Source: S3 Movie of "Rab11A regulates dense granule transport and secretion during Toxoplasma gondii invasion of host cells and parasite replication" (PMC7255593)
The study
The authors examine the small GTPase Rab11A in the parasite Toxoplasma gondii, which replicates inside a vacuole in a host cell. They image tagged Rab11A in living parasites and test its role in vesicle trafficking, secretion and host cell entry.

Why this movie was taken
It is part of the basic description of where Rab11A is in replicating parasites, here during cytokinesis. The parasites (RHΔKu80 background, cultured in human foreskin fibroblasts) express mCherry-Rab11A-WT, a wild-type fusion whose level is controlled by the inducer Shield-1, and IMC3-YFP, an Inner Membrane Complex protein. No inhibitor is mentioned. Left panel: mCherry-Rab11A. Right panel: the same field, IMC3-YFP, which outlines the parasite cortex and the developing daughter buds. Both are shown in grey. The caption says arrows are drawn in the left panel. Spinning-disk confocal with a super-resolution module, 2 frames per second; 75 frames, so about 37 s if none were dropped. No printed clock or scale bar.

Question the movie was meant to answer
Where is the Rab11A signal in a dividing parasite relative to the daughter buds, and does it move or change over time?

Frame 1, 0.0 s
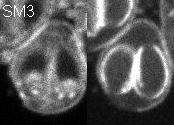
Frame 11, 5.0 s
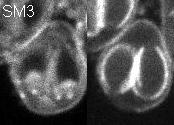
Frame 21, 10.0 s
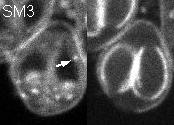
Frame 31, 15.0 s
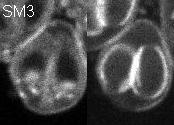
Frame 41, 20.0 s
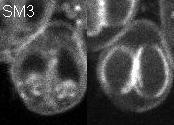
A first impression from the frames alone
A Rab11A vesicle follows the curve of the outer bud wall basally, with one fast step and then a slow phase. Seen: a faint brightening at 9.5 s becomes a distinct spot on the wall at 10 s, jumps basally by 10.5 s, then creeps along the wall until 12 s and is gone at 12.5 s. Inference: the bud surface or its cytoskeleton guides vesicles toward the growing edge, and slowing near the rim may be capture. The fluorescence alone does not show whether the vesicle is inside the bud or in the maternal cytoplasm outside the wall.

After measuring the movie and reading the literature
Rab11A vesicle glides along a daughter bud wall
In one dividing Toxoplasma parasite, a single Rab11A-tagged vesicle moves for two to three seconds along the side wall of a forming daughter towards its open end, fast and then slower, and then vanishes; the authors already marked this vesicle with arrows, and the movie cannot show whether it was captured there.

What cannot be tested comes first. One confocal plane of one dividing parasite, without an actin or tubulin marker, cannot show what carries the vesicle, which side of the bud wall it is on, or why it disappears. None of the five other movies opened offered a usable bud rim, and the fast-then-slow pattern did not repeat in the few directed windows of S1 and S2 (0 of 4 and 0 of 2; 2 of 4 showed the opposite).

Toxoplasma daughters grow inside the mother, each in a cup of inner membrane complex that lengthens towards an open, basal end. Here the bud tips and Golgi-like Rab11A signal are at the bottom and the open ends at the top.

The spot is real. In frames 21-25 it stands 12-23 robust SD above background, while the worst of 32 blank frames gave 6.0. Frames 20 and 26 are marginal. It moves towards the open end with steps of 3.5, 4.3, 1.2, 1.6 and 1.6 pixels, error 0.2-0.3 pixels. Without the doubtful frame 20 there is one fast step and then slow ones, and constant projected speed is still unlikely (P=0.0007 at twice the error). Evidence for a directed path weakens from P=0.003 to 0.017, for a track selected by eye.

Guidance by the wall fits: four of five steps are within 23 degrees of its tangent. A narrow gap between nucleus and wall would, however, channel unguided motion too. Capture at the rim is undecided. In favour, 2 of 3 arrowed runs are last seen near the rim of the open daughter, and an unarrowed spot rests for three frames where the first one slowed. Against, 1 of 3 stalls about ten pixels short, and two signals are later found further apically, so motion is not purely basal. Slowing caused by leaving the focal plane would need a tilt of about 68 degrees while the spot stays bright, which is unlikely but not excluded.

Directed displacements occur in both untreated movies tracked and in 0 of 768 windows of the cytochalasin D movie, in line with the paper's actin conclusion, though scales are uncalibrated and that movie is short. They say nothing directly about buds.

The paper already states that Rab11A vesicles move along the daughter bud scaffold in this movie, and its arrows follow this vesicle. Fig 1 and S1 Fig do not plot it. Directed, reversing, actin-dependent vesicle runs are known for Rab6, and Rab11A delivery to daughters is known. What remains is the speed change and endpoint of one track: a lead for three-dimensional imaging of many vesicles, not a finding.

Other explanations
1) Capture or delivery at the growing rim, about 10%. For: 2 of 3 arrowed runs are last seen near the rim, and an unarrowed wall spot stays at (73,53-54) for f42-44, close to where the first slowed (72.5,52.7 in f23). Against: 1 of 3 runs stalls well short and the signal later lies further apically; the unarrowed spot is found 4.7 px further apically in f45; no fusion or retention is seen. 2) Leaving the focal plane at constant 3D speed, about 10-15% for the slow phase. For: dimmer at f24, lost by f26-27. Against: the slow/fast ratio of 0.37 needs a tilt of about 68 degrees to the image plane for three steps while the spot remains 16-23 SD in f23-25. Not excluded without z. 3) Diffusion or cytoplasmic flow in a narrow gap, about 10-15%: wall-parallel motion would follow without a track; in a 1D gap five same-sense steps have P about 0.06, four about 0.13. The observed reversals of other spots suit this rival too. 4) Maternal side of the bud wall: not excluded because of registration; this is a question of position and does not compete with the others. 5) Noise, drawn arrow, bleaching: rejected for f21-25; the arrow is absent in f23-25.

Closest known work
Nearest: PMC7255593 (opened, passages): same movie, same arrowed vesicle, transport along the bud scaffold stated; left over is only the unreported kinetics and endpoint of one track. PMC2622761 (opened, passages): Rab11A needed for IMC maturation and plasma-membrane delivery to daughters, binds MTIP/MLC1, myosin-driven vesicle model; no single-vesicle track on a bud wall in the passages. PMC7880465 (opened, passages): Rab6 vesicles, directed runs (0.92 um/s, 1.6 um), bidirectional, often reversing, absent in cytochalasin D, about 30% fewer after oryzalin; not about bud walls. PMC2912401 (opened, passages): Rab11B accumulates at the growing daughter IMC, delivery model; different Rab, no such track in the passages. PMC6744512 (opened, passages): F-actin-dependent movement of recycled micronemes into daughters; different cargo. PMC4134349 (opened, passages): IMC growth with GAP40 over hours; no vesicle track on bud walls in the passages.

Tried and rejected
Noise, arrow or bleaching as the source of the spot (rejected for f21-25; f20 and f26 are marginal). Frame 46, a one-frame dimming of the left panel, excluded. Registration to decide inside versus outside: inconclusive. Shared fast-then-slow pattern in S1 and S2: among directed windows 0 of 4 and 0 of 2 showed a first-two/last-three ratio of 2 or more, 2 of 4 in S1 showed the opposite, so the pattern did not repeat in the few cases available. Whole-movie median hid the long-lived between-bud spot; redone with a spot-free background. S4, S5 and part of S2 inspected by eye only.

